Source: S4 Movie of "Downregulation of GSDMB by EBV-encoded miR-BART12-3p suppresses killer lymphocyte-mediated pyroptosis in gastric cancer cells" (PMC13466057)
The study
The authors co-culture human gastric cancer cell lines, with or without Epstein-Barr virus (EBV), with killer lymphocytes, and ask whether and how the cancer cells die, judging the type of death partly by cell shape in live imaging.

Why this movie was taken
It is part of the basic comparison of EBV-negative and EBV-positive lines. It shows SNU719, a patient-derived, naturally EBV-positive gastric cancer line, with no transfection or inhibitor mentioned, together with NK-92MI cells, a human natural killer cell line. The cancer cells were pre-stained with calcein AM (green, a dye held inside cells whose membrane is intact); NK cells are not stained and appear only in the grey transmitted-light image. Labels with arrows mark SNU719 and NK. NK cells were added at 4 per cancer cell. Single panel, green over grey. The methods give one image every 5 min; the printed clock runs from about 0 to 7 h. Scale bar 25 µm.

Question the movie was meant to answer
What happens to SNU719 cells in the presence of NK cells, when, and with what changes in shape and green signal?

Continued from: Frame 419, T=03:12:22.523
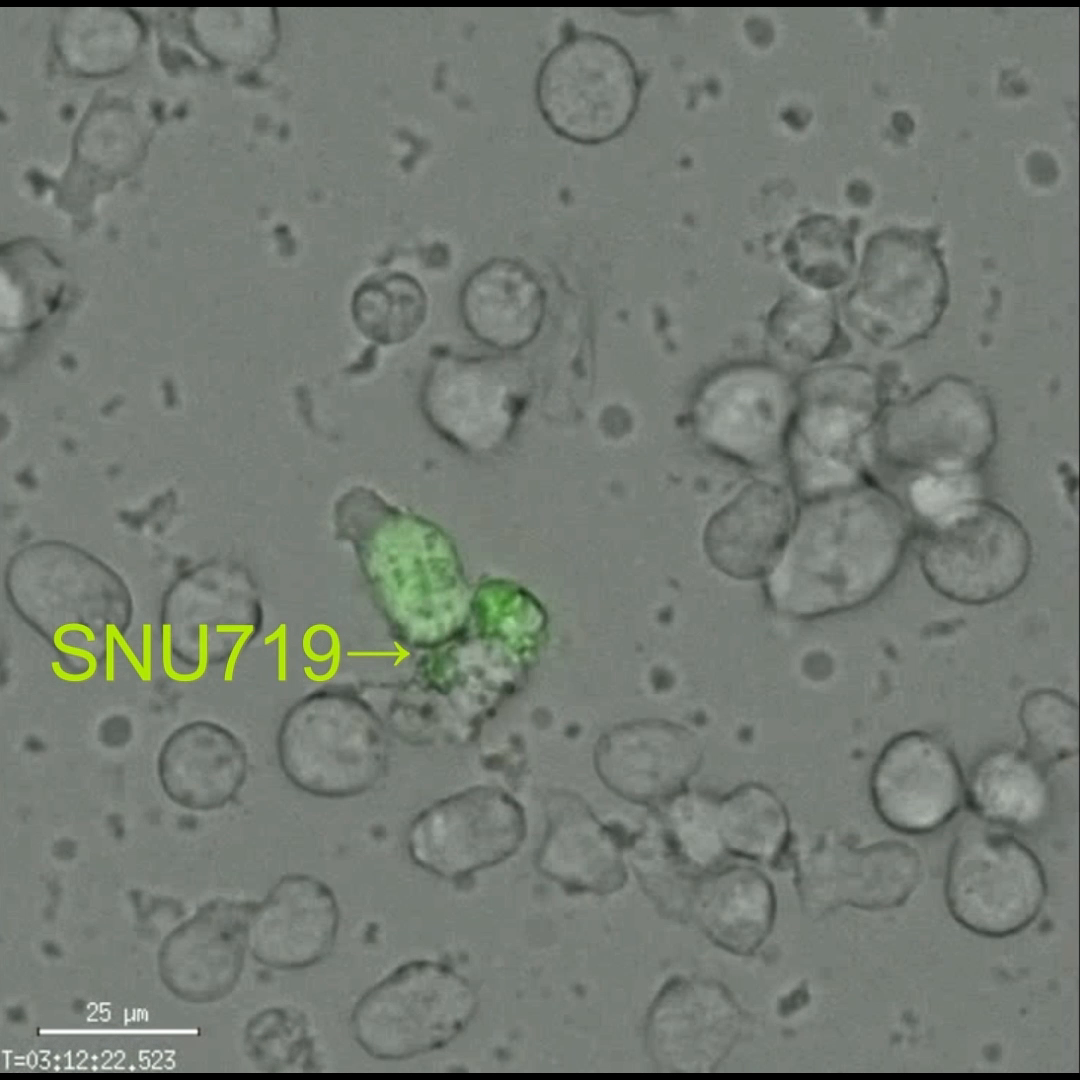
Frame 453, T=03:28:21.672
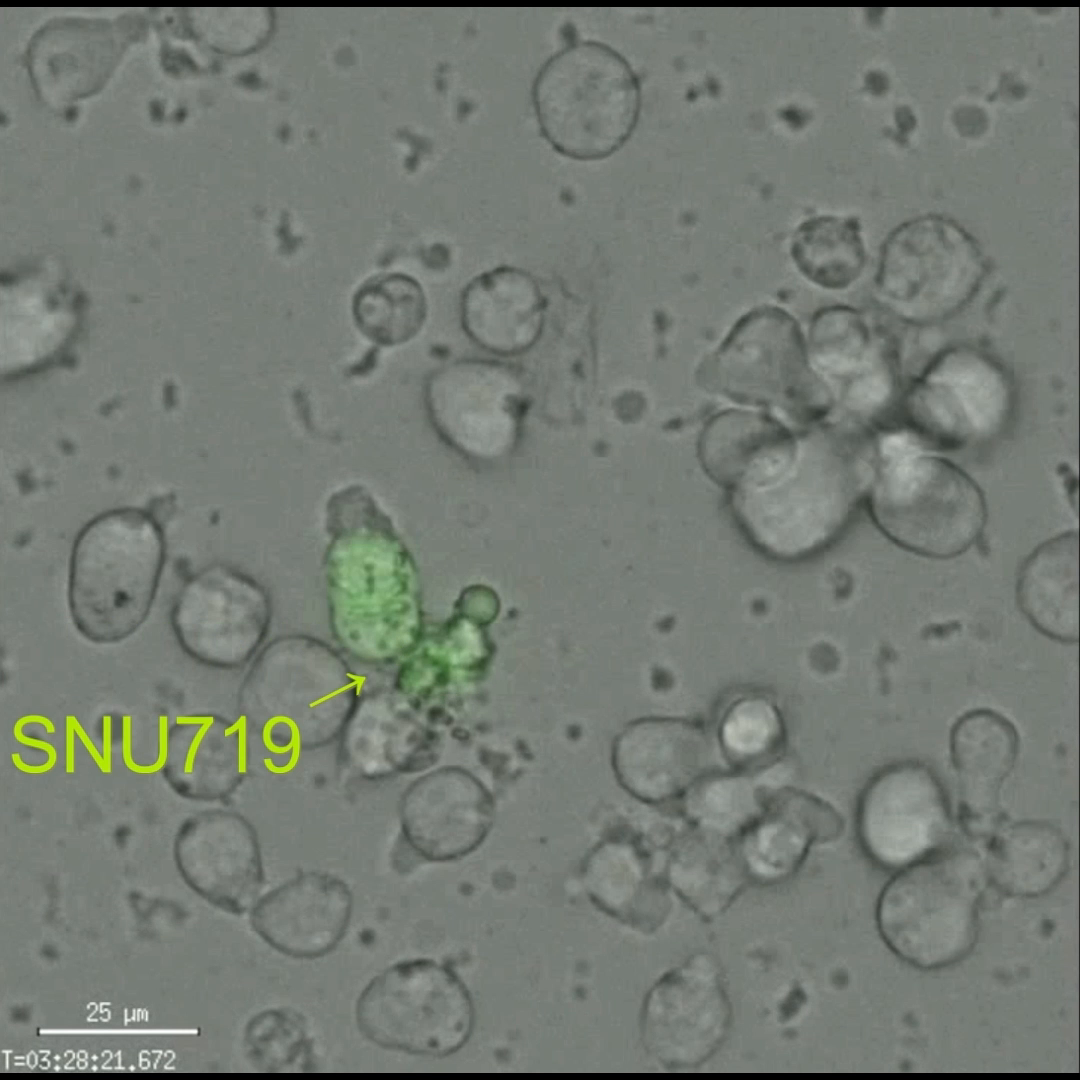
The dead lower SNU719 cells disintegrate further in a sudden step, and some fragments now lose dye. Their compact calcein-holding body persists until about 3:24, then opens within four minutes into irregular lumps with a smooth, dimmer sphere about 6 µm across. At that step the dye of the whole group falls by about 14% and the brightest spots largely vanish, while the upper pair's brightness hardly changes, so at least one sealed fragment has probably ruptured. This fits apoptosis moving into secondary necrosis about an hour after fragmentation; a leak this late says little about how death began. The sphere could be an apoptotic body, or a bleb swelling as its membrane starts to fail. The pale granular body, nearly free of calcein, now lies apart from the bright lumps and is still probably an NK cell with adherent debris, although a corpse is not excluded.

The upper pair, now so overlapped that it reads as one smooth oval, keeps its calcein. The unstained body on its top has become ragged, and a large, rounded, presumed NK cell has moved close to its base, so this is a possible new encounter, without visible damage yet. Elsewhere, clumped NK cells keep rearranging and extending lobes.

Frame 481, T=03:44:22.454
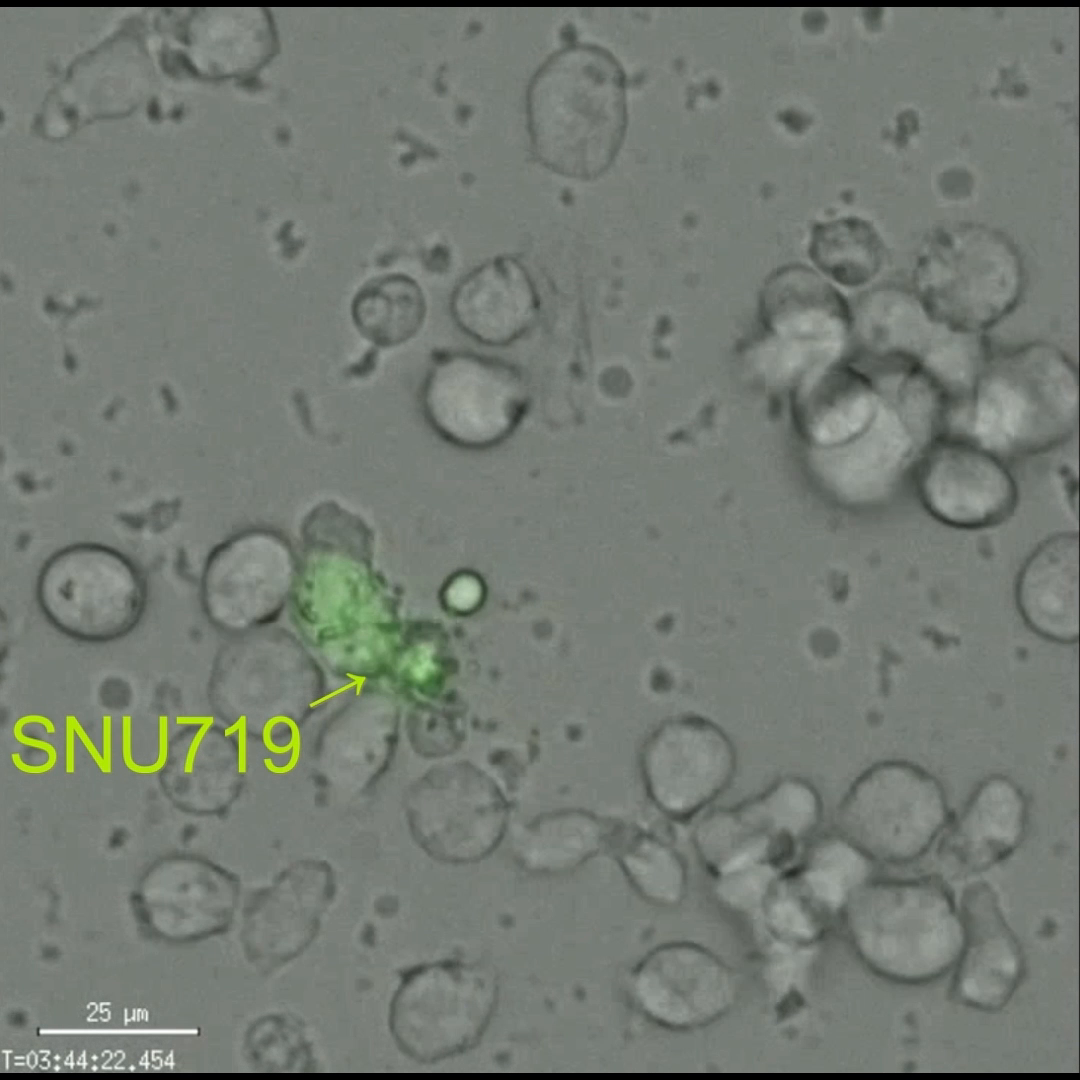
NK cells close in on the upper SNU719 pair, but the pair does not visibly begin to die. The large presumed NK cell near its base stays close for 16 minutes, and a second closes a gap of roughly 9 µm to press against its side by about 3:44. The oval keeps a smooth edge wherever it is free of neighbours, and its calcein does not fall further. Its rougher look comes from dark, ring-like vacuoles inside it and from the older fragments, which now lie over its lower end and hide that outline. No bleb projects from it, so contact has not yet produced the change that followed within 20 minutes in the lower pair.

The dye-filled sphere separates from the dead lower pair by about 3:36 and stays intact, which favours a sealed apoptotic body over a failing balloon; its bright look is mostly refraction of the transmitted light, since its dye is weak.

The pale body below becomes smooth and tapered, with the small granular body now beside it as a separate object. An NK cell that had been overlain by debris fits this much better than a corpse. Clumped NK cells elsewhere keep remodelling.

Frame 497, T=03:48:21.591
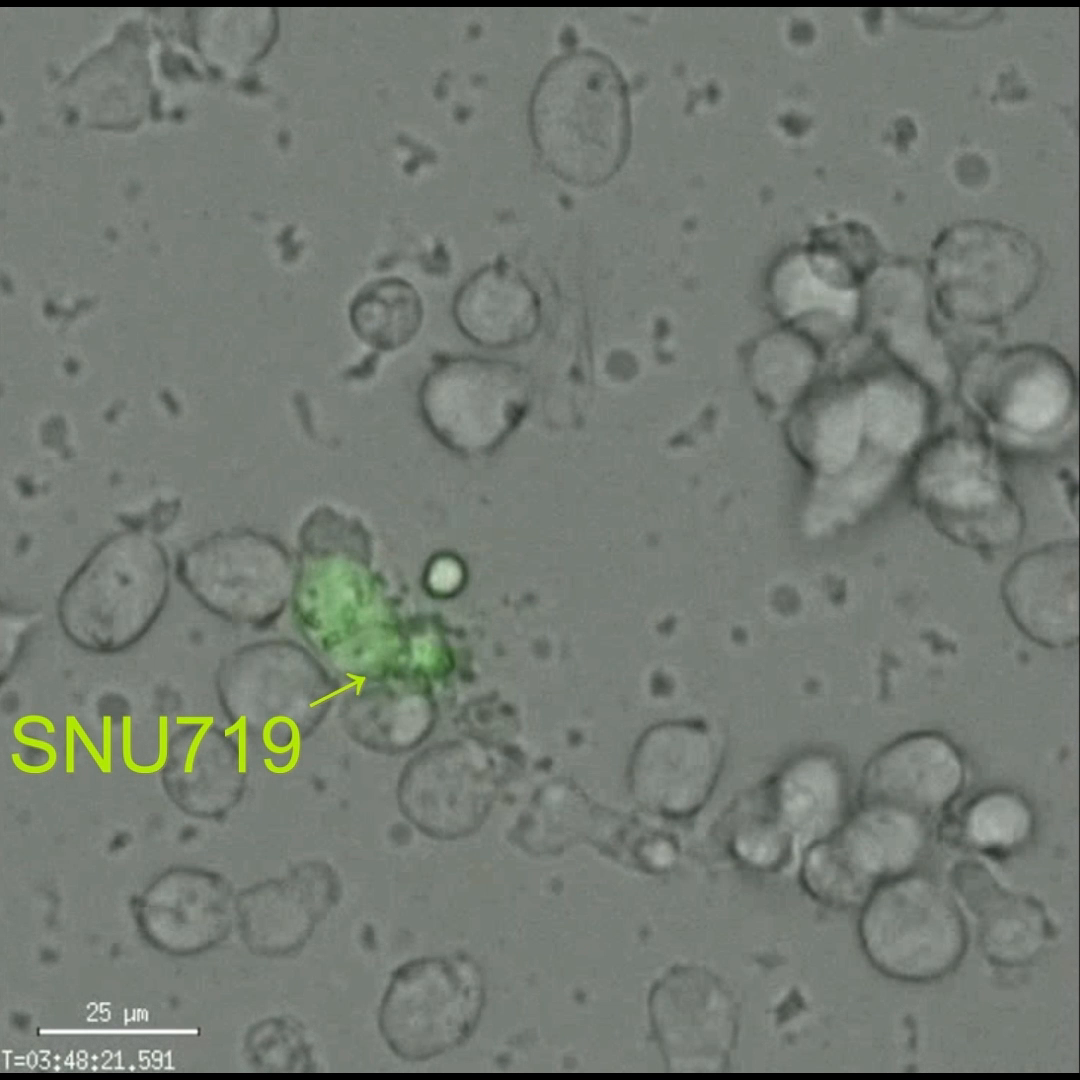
The NK cells tighten their hold on the upper SNU719 pair, which still shows no sign of dying. The NK cell at its side changes from round to a teardrop with its broad end flattened against the pair and its pointed tail away, consistent with a polarised lymphocyte pressing its front onto a target, although ordinary crawling could look similar. The large neighbour stays close, and the tapered pale cell below rounds up beneath the pair and fragments, supporting its reading as a live NK cell.

The pair's free edges stay smooth, its ring-like vacuoles persist, and no bleb or balloon forms. Its lower end remains obscured by the older fragments, so subtle damage there cannot be excluded.

The older remnants dim at their brightest point, perhaps through dye leakage or a focus shift, while the detached sphere drifts slightly and stays sealed. Away from the targets, clumped NK cells rearrange strongly and one extends a broad lobe, so motility is not confined to cells touching SNU719.

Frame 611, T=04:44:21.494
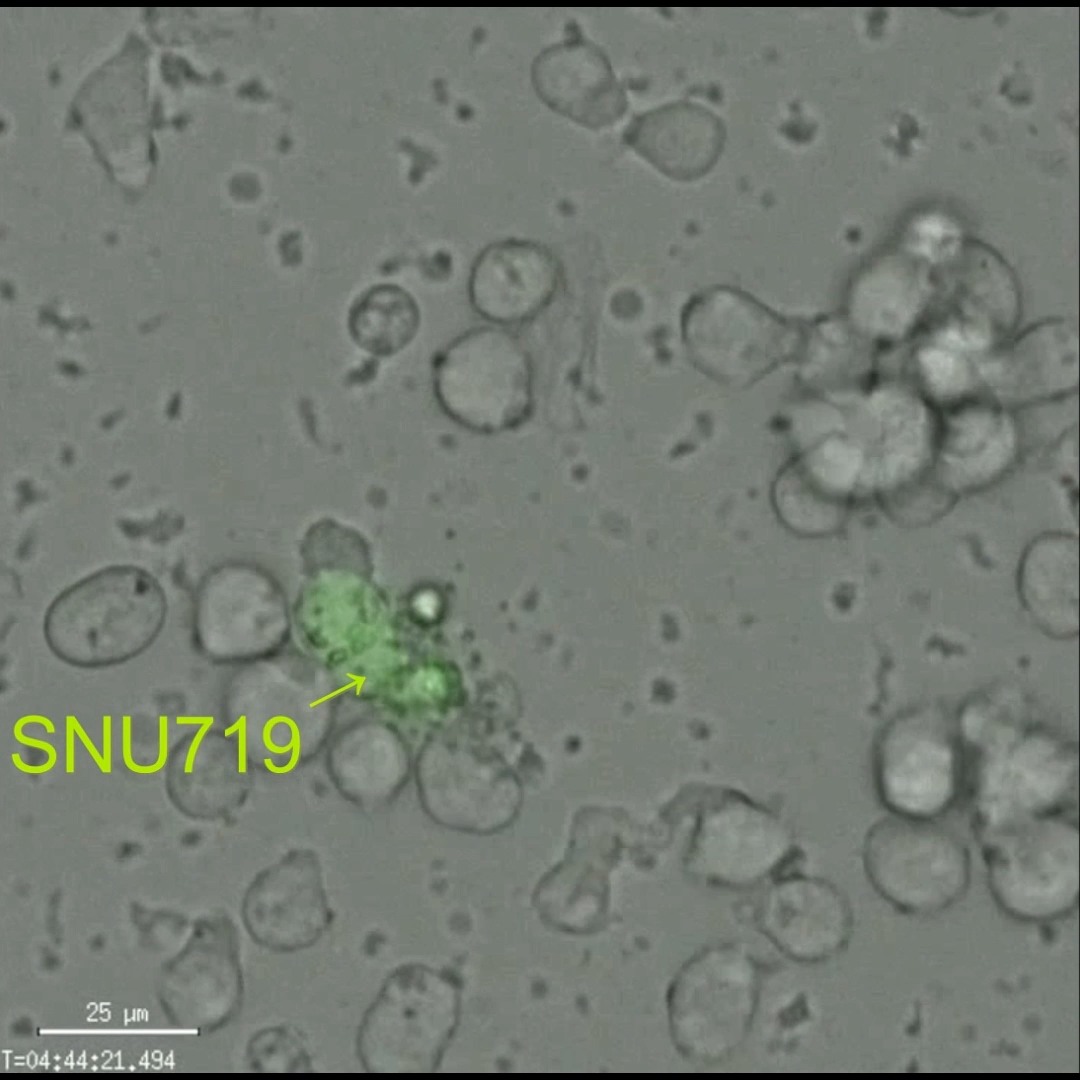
The NK cells stay around the upper SNU719 pair for almost another hour, yet the pair does not die. The lower pair went from lumpy to beads in about half an hour; here one cell stays rounded, smooth, dye-filled and vacuolated, and total calcein falls only about 4% in 56 minutes, less than its drift before any killing. The paler, ragged region below is where its neighbour lies under the older fragments, so I cannot judge that cell's outline, but it neither sheds blebs nor empties. The dye-filled sphere drifts back toward the pair and looks smaller and darker-rimmed, through shrinkage or focus.

Close, lasting contact is therefore not enough to kill these cells quickly.

Away from the targets, a large oval unstained cell about 16 by 21 µm becomes two between 3:56 and 4:00, and the pair ends as teardrops joined at their tips. Their combined size fits one NK-92MI cell dividing, although two overlapping cells separating could look similar. The large clump keeps reshuffling without dispersing, so its cells remain motile while adhering.

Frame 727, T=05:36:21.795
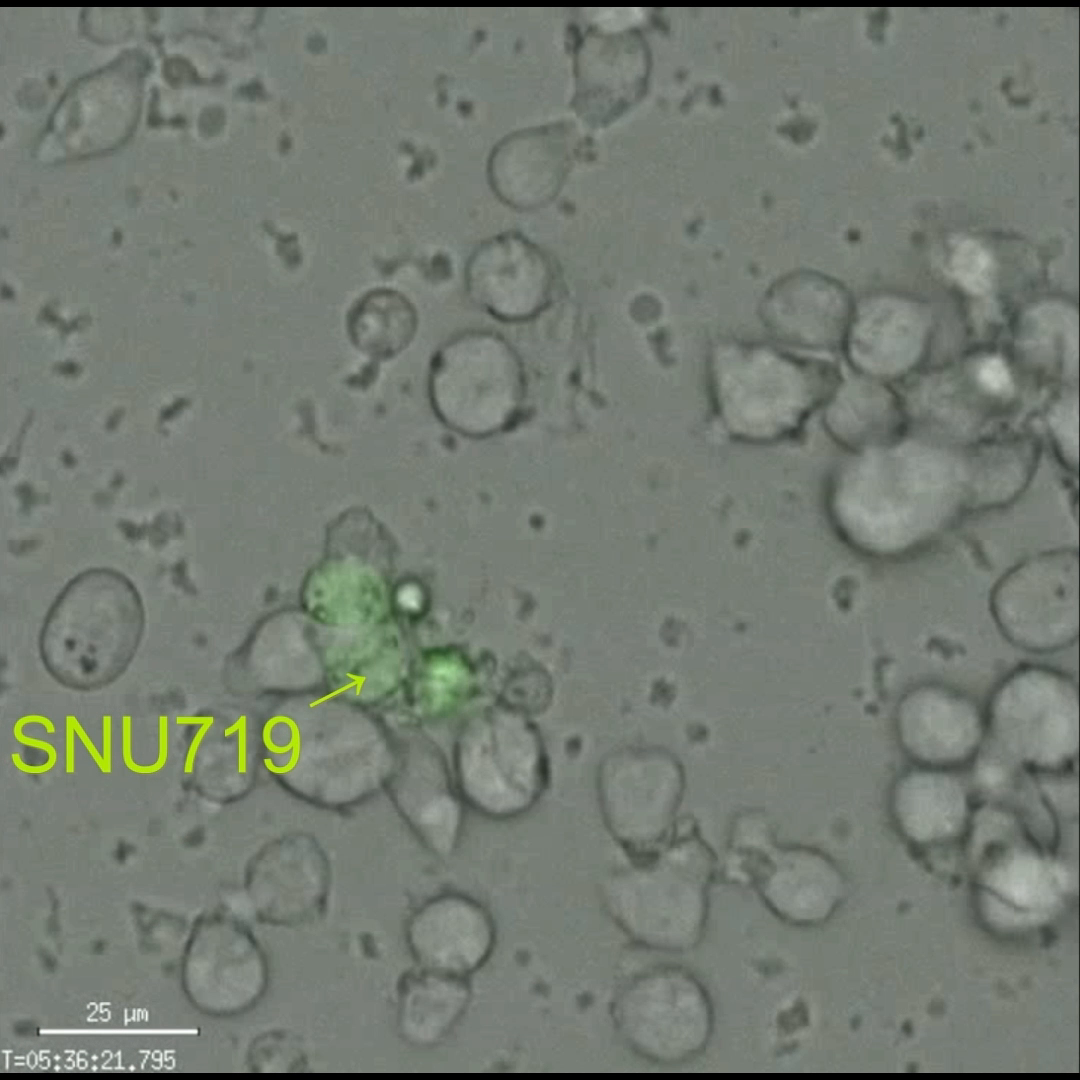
The upper SNU719 pair survives, despite nearly two hours with NK cells close by, and an NK cell is now pushing between its members. The cell at the pair's side stretches toward it by 5:32 and rounds against the junction by 5:36, just as the oval opens into two distinct, rounded cells about 12 µm across, both holding calcein. The NK cell probably helped to part them. The upper keeps its dark vacuole-like spots; the lower is paler but smooth-edged, so its ragged look before came from overlap with its neighbour and the fragments. Earlier sublethal damage remains possible.

Other NK cells crowd below, rounding or elongating. Contact alone has not guaranteed rapid death; weak activation, inhibitory signalling or depleted cytotoxic granules could explain this, but none is measured here.

The dead pair's bright remnant is now compact and apart from the survivors, still retaining dye, so some fragments remain sealed. The granular, dye-free body beside it appears to be the cap that lay on the lowest cell long before it died, so it is probably not a cancer-cell corpse. The teardrop NK cells remain linked or adherent at their tips until late, consistent with delayed separation after division.

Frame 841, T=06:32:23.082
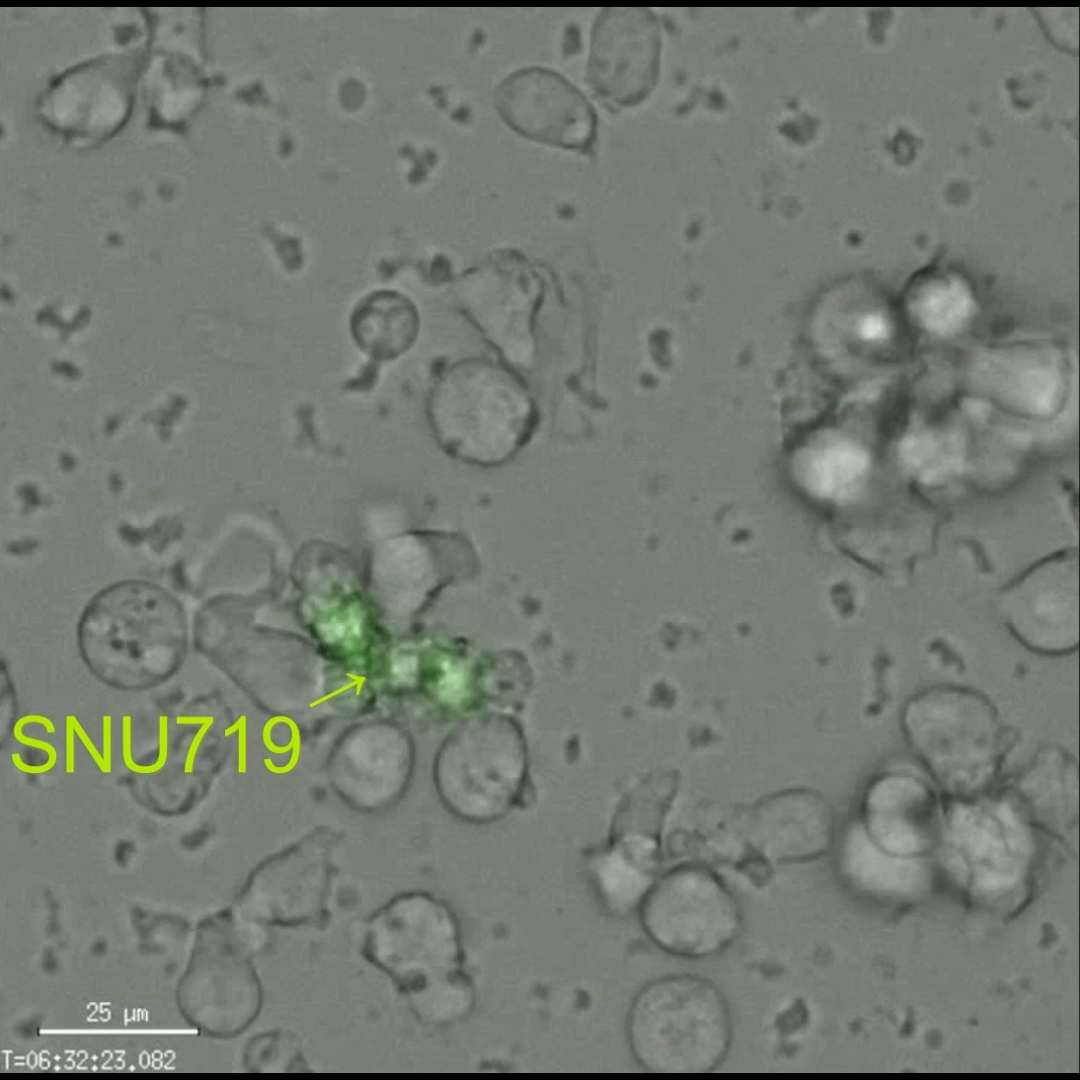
The upper SNU719 pair now dies as well, so none of the four cancer cells keeps an intact, smooth outline. The NK cell that had pressed into their junction lies over it at 5:40, emerges on the far side by 5:44 and rounds up beside the upper cell by 5:48, where an NK cell stays. The lower, paler cell looks smaller and less distinct by 6:04 and irregular by 6:08, while the upper is still smooth; by 6:12 the upper is lumpy, and by 6:20 the pair is a ragged cluster of beads. This repeats the first pair's sequence, including an NK crossing some 20–30 minutes before. Total calcein does not fall during the collapse, so the cells fragment without emptying, which favours apoptosis with caspase-driven contraction. The abrupt end after hours of contact suggests that a new effective hit, or accumulated damage, crossed a death threshold.

By 6:32 a thin-walled, calcein-free bulge lies beside the neighbouring NK cell. It is probably an NK protrusion, since no dye was lost from the cancer cells. Elsewhere, the NK clump keeps reshuffling, so its cells remain motile and adhesive.

